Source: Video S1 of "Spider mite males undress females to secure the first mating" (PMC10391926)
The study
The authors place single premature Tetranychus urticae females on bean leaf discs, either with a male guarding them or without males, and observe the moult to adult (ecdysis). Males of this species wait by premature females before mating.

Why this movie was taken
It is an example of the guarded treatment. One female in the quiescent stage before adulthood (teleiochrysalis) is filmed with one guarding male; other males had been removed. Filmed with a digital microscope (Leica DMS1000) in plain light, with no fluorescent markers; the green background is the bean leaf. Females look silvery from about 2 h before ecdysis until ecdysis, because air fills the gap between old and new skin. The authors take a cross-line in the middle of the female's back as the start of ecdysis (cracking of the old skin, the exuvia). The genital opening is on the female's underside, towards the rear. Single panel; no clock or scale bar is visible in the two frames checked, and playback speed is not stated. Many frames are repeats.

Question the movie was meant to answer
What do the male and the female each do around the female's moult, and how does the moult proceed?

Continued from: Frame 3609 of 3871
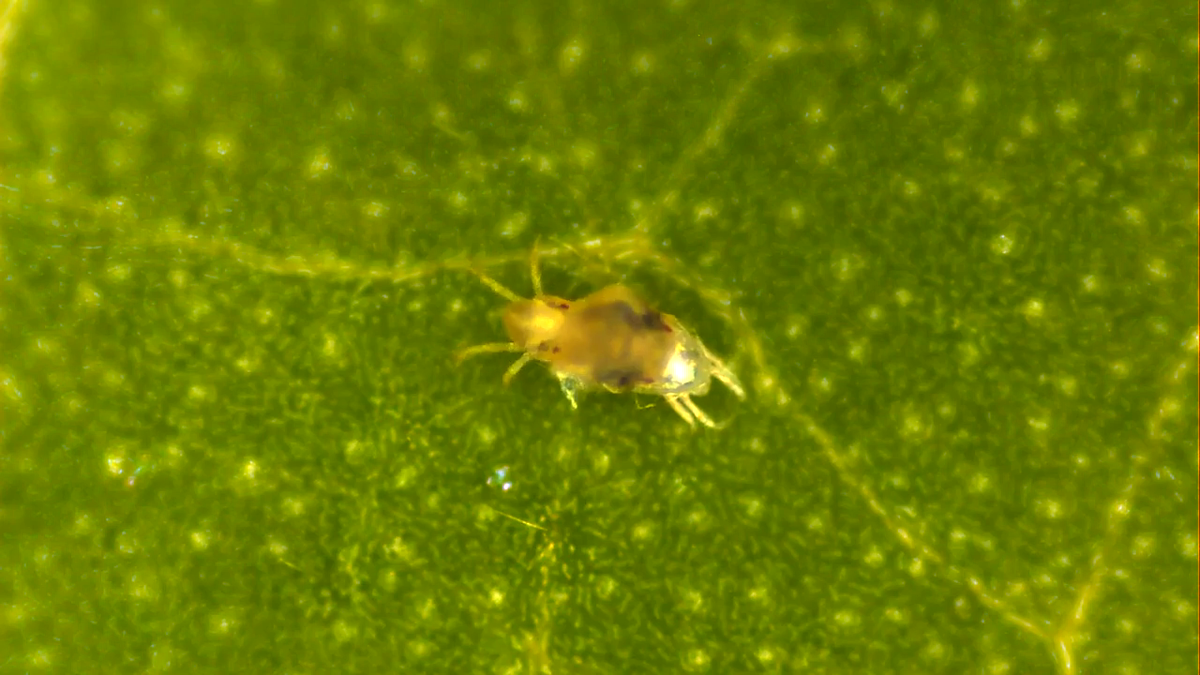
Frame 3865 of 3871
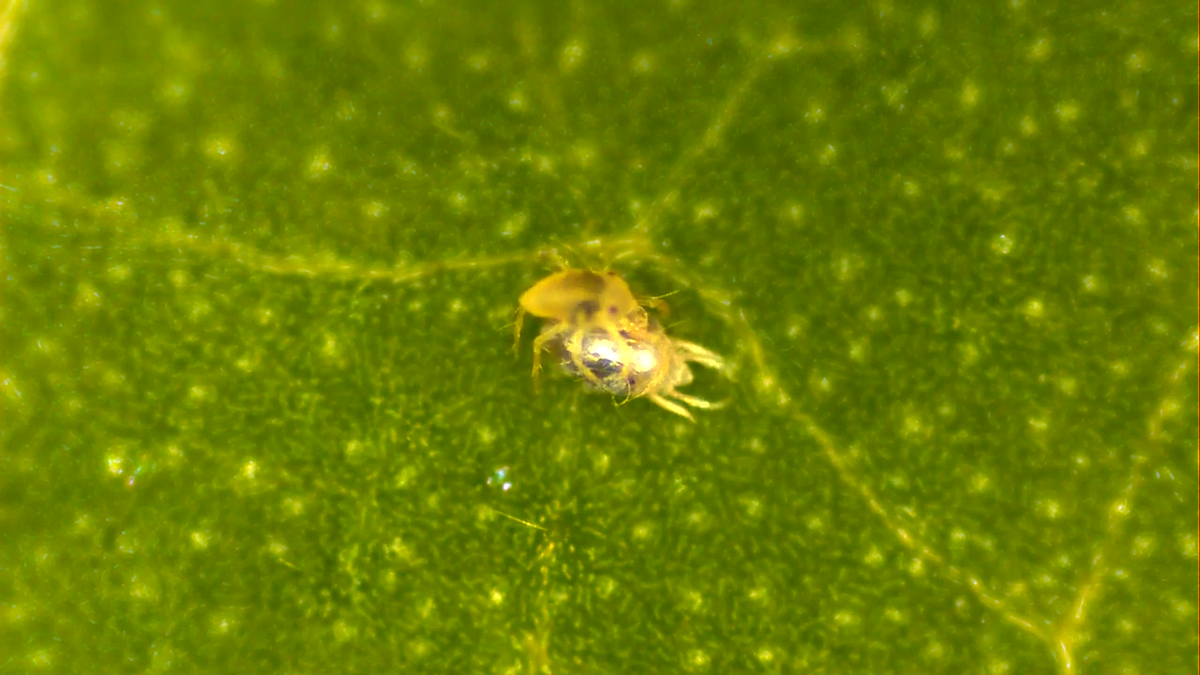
The pair is back in precopulatory guarding with an unmoulted female because the movie replays its own opening. Her moult has not reversed: split skin does not reseal, and an air layer does not refill over exposed adult cuticle. From just after the joined posture to the end, each image follows the opening footage in the same order and at a constant delay, so these are events already described. Her whole back is silvery, the crumpled rear skin is absent, and the male lies against her vein-side flank with his head pointing with hers.

In this replay his forelegs again arch beside her head end and change position repeatedly, then come down across the front of her back. Her legs stay rigid. It shows what guarding looked like well before the crack and adds nothing about what followed mating.

The joined posture therefore remains the latest stage filmed. The crack, the rear-first moult and the probable mating stand, but shedding of her front skin, separation of the pair and any sperm transfer are not shown in this movie.

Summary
A spider mite female can mate only after her rear end leaves the last juvenile skin, so the male guards her until then. From frame 1 to about 1900 she shows no definite crack: her legs are rigid and trapped air makes her back silvery. He stays in contact, shifting from flank to mount to rear flank and repeatedly moving his forelegs over her. Between about 1900 and 2041 a sharp edge with air-free brown cuticle behind it appears at mid-back, so the skin has probably cracked. By 2529 the gap is broad and he is head-down at its rear margin. From about 2780 her rear skin folds into a loose flap that moves back with his head, and until about 3297 he retreats in steps, with a pause, while her front skin creeps forward. A probable hind leg is free by 3153. From 3321 he has reversed and closes in on her rear. By 3561 his rear is curled up against her raised hind end, probably in copulation, and this holds through 3609 while her front stays sheathed. From about 3610 the movie replays its opening. Real durations are unknown because playback speed is not stated.

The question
The movie answers it mostly. The moult starts with a mid-back crack (about 1900–2041); the rear skin is shed first (2780–3369), while the front skin and leg sheaths stay on through 3609. The male guards and works his forelegs over her back before and around the crack, puts his mouthparts at the split, backs away as the rear skin comes off, then probably mates before she has finished moulting. The female flexes a freed hind leg (3153–3233) and probably pushes or lengthens forward. His retreat with the loose skin fits stripping of the exuvia, and guarding males of this species are reported to help females moult (PMC7203586), but here his mouthparts are never resolved. The study's second guarded pair shows the same order, with pale skin stretched between the male's front end and the female's rear. In the study's movie of a female without a male, the female frees her front legs and leaves the front skin first, while old skin appears to stay on her rear. Genital contact and completion of the guarded moult were not seen.

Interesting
1. The order of shedding differs: rear first in both guarded females, front first in the one filmed without a male. Males may redirect the moult so that the genital end is exposed early. Confidence is moderate, because only three females are compared. Scoring which half comes off first in many guarded and unguarded females, and removing the male at the first cross-line, would test this.

2. Her front skin moves forward while the male moves back (3009–about 3220), then stops. He may pull while she pushes, or her released body may simply lengthen. The opposite motion is clear, its driver is not. Side-view filming at higher magnification would separate his pull from her push.

3. The front half of the moult seems to stall while the pair is joined (3561–3609). Mating may delay emergence, or he may simply hold her in place. Confidence is low because the joined footage is short. Removing males just after the rear is freed and timing front shedding would test this.

4. His forelegs move over her back from the start and again while the crack appears. The study's authors suggest that drumming stimulates her to bulge and crack; checking her state or re-gripping would look similar. Confidence is low from this movie. Comparing drumming with time to cracking across pairs, or touching females artificially, would test this.

